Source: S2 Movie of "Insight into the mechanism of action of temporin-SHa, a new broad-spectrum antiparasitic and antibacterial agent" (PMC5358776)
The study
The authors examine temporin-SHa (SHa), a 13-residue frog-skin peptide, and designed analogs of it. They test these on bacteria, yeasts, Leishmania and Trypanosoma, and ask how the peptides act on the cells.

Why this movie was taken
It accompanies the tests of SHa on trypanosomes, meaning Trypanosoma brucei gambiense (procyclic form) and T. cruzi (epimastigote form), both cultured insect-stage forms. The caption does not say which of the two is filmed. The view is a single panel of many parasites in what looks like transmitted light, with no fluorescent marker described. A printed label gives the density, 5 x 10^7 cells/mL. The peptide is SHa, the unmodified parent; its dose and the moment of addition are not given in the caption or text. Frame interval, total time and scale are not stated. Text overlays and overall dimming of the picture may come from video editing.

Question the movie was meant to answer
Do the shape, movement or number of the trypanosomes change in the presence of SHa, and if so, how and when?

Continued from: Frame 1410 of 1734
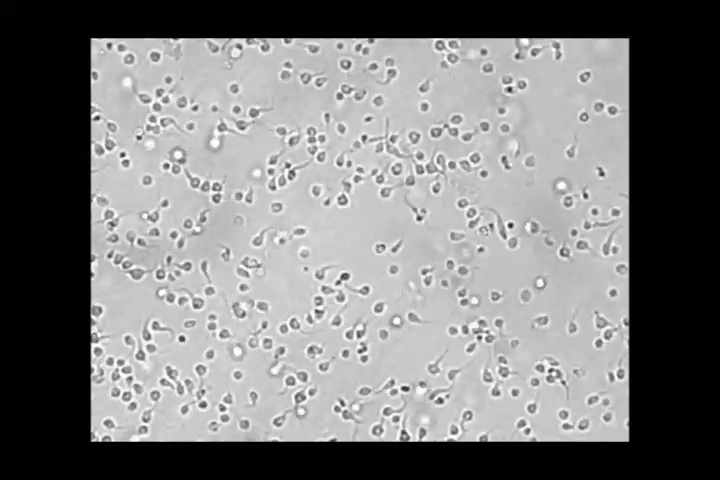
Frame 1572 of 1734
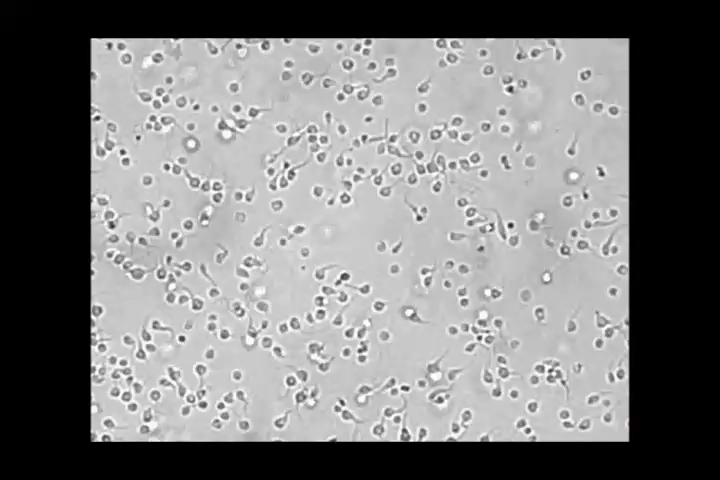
In this undated view most SHa-exposed trypanosomes, whether disc, tadpole or surviving spindle, keep their place and tail angle. The curved cell and long spindle are also still, so a retained corset need not mean a working flagellum. The stillness is partly one of time scale, however. The bright, out-of-focus bodies glide in the same shared direction as before but about 40 times more slowly per frame, so, if the flow is unchanged, this stretch covers only about 7 s. Over about 5 s the field changes roughly as much here as it did at 13–14 min, so no further loss of motility is shown. The drifting bodies are probably inert cells carried by fluid above the settled layer.

At least one rounded cell is still swimming. Near a pair of discs at the edge of the field, a compact body with a short, intermittently visible tail moves off against the drift, turns beside a tailed cell and heads back while its neighbours stay fixed. Its flagellum must still beat, so rounding by itself does not stop the motor.

Pale discs persist and no cell visibly bursts. Sustained leakage or energy failure still fits, but stillness over seconds does not prove arrest, and arrest does not prove death.

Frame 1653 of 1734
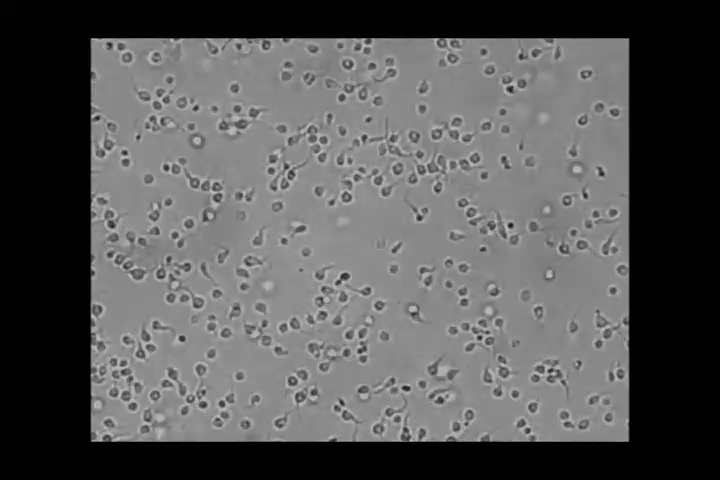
Most SHa-exposed trypanosomes remain rounded and still over this brief stretch, probably a few seconds, but a few clearly produce force. Near the lower edge, one tailed cell leaves its neighbouring disc and repeatedly lengthens, curls and re-extends while the cells around it hold still. A passing current would hardly reverse its posture like this, so its flagellum probably still beats, too weakly or irregularly to swim far. Near a pair of discs at the edge of the field, the round swimmer with a short tail turns again and heads back toward where its loop began, across the drift that carries the out-of-focus bodies. A changing heading is active swimming rather than dislodgement.

Near the centre, one disc continues to lose contrast and is left as only a faint outline, while the tailed cell and another disc beside it stay distinct. It briefly darkens a little before fading again. Because its neighbours remain in focus and it does not take on the bright halo of lifted cells, it may be leaking its contents to become a ghost, the best candidate yet for cell lysis, although tilting or lifting out of focus is not excluded. Such cells are rare, so late, uneven membrane failure fits better than synchronous bursting. The final darkening is a video fade.

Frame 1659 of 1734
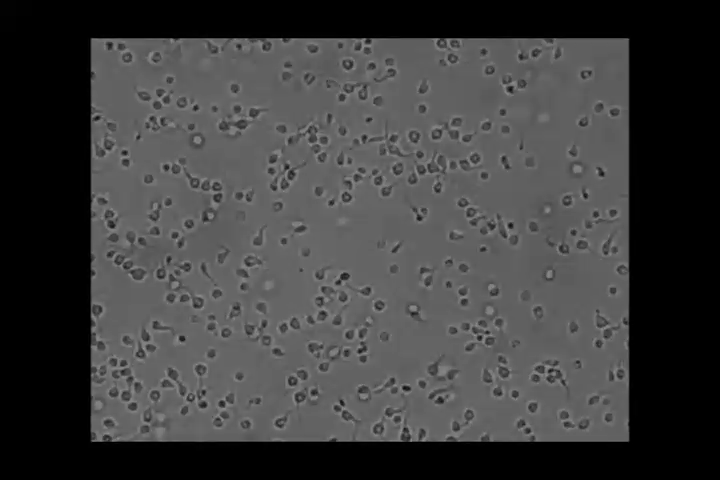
Nearly all the SHa-treated trypanosomes stay rounded or tadpole-shaped and still over these few frames: the discs, most tailed cells and the few remaining spindles keep their places, and most visible tails keep their angle. The small cell in the lower part of the field that changes, from a compact, curved body to a flattened, two-lobed outline, is the same tailed cell that was lengthening and curling just before. Its continuing changes make residual flagellar bending likelier than passive tilting, so at least some rounded or tailed cells still have ATP.

The faint cell near the centre that I called the best candidate for lysis stays as a dim outline beside its distinct tailed neighbour and does not regain contrast. A cell that has lost its contents would look like this, though the fade now lowers contrast everywhere and a tilt cannot be excluded. Other pale discs persist unchanged. Progressive leakage or energy failure remains plausible, but bursting is not demonstrated; fine tails lost in the fade are not evidence of flagellar shedding.

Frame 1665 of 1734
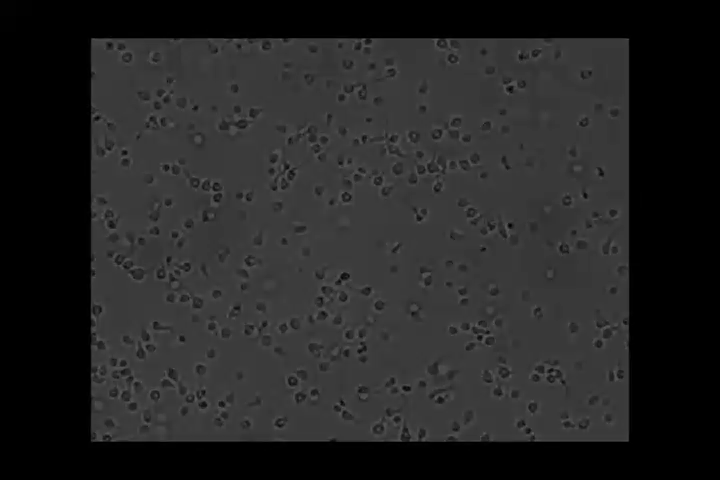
Most SHa-treated trypanosomes again show no movement. Discs, tadpole-shaped cells and the few surviving spindles hold the same places and groupings, as expected if flagella have lost the energy or ion balance needed to beat, although the interval is too short to prove arrest.

The clearest exception is the small tailed cell in the lower part of the field. It passes from two-lobed to flattened, then to a bent form with an upturned arm, while the rounded cells nearest it keep their positions. Repeated reshaping of the same cell makes residual flagellar bending more likely than a single passive tilt, although the fading picture blurs its edges. SHa's effect therefore still looks uneven, with a few cells retaining some ATP.

The faint cell near the centre can no longer be judged as a ghost, and the loss of pale bodies and thin tails belongs to the video fade, not to lysis or flagellar shedding.

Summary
These are Trypanosoma cruzi epimastigotes, named on the movie's opening card. They keep a spindle shape with a microtubule corset and move by an ATP-powered flagellum. Both depend, directly or indirectly, on a membrane that maintains ion and water balance. In the clip labelled negative control, no peptide (frames 375–741), about 70% of cells were more than three times as long as wide, and cells bent and pivoted in loose, reversible clusters. A card then announced 50 µM temporin-SHa; the addition itself was not visible. The treated sequence is time-lapse, one labelled minute per 36 frames. At 1 min many cells still moved, but only about 40% were that slender. Rounding and stalling deepened together: by 6 min tailed, rounded cells prevailed, motility fell mainly up to about 8 min, and compact bodies reached nearly 60% by 14 min. The undated view after 15 min shows slightly more discs and a few cells still swimming or flexing; its slow playback covers only about 10 s. Progressive membrane leakage with energy loss is plausible, because SHa kills related Leishmania mainly by permeabilising membranes (PMC7055270), but leakage was not measured here.

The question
The movie answers largely for shape and movement. Slender cells fall from about 70% (control) to 40% (frames 880–894, 1 min), 21% (6 min), 14% (frame 1248, 11 min) and 5% (frame 1411). Between 2 and 8 min the field becomes far more alike from one 5 s step to the next, then changes little more. The late stillness (frame 1572) is partly slow playback: per second, it resembles 13–14 min. Number did not fall: objects in focus rose by about a third from 2 min to the end, as settling and loosening of clusters would cause. No lysis is confirmed; one disc near the centre steadily lost contrast late and is the best candidate. The no-peptide clip is short, untimed and not shown being mixed, and the treated view is a new field, so handling effects are not fully excluded, and membrane damage and death are not established.

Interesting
1. Shape and motility can separate. One rounded cell swims a loop late (frames 1411–1640), another tailed cell flexes, and some surviving spindles are still. Corset failure and flagellar arrest may have different thresholds. Confidence is high that some rounded cells swim; high-speed imaging with tubulin, ATP and calcium reporters could order the events.

2. Cells round without clear swelling. Projected area falls by about a fifth and a rough volume estimate rises by no more than about 20%, so the body may shorten at similar volume, often keeping its flagellum. Confidence is high for rounding, moderate for little swelling, low for the flagellum's fate. Volume imaging under varied osmolarity, with labelled flagella, would test this.

3. Cells respond unevenly, and discs persist without mass bursting. Peptide binding, cell-cycle stage or membrane repair may differ. Confidence is high for heterogeneity, low for its cause. Fluorescent SHa with a membrane-impermeant DNA dye, cell-cycle markers, and washout and regrowth would test uptake, permeability, susceptibility and survival.

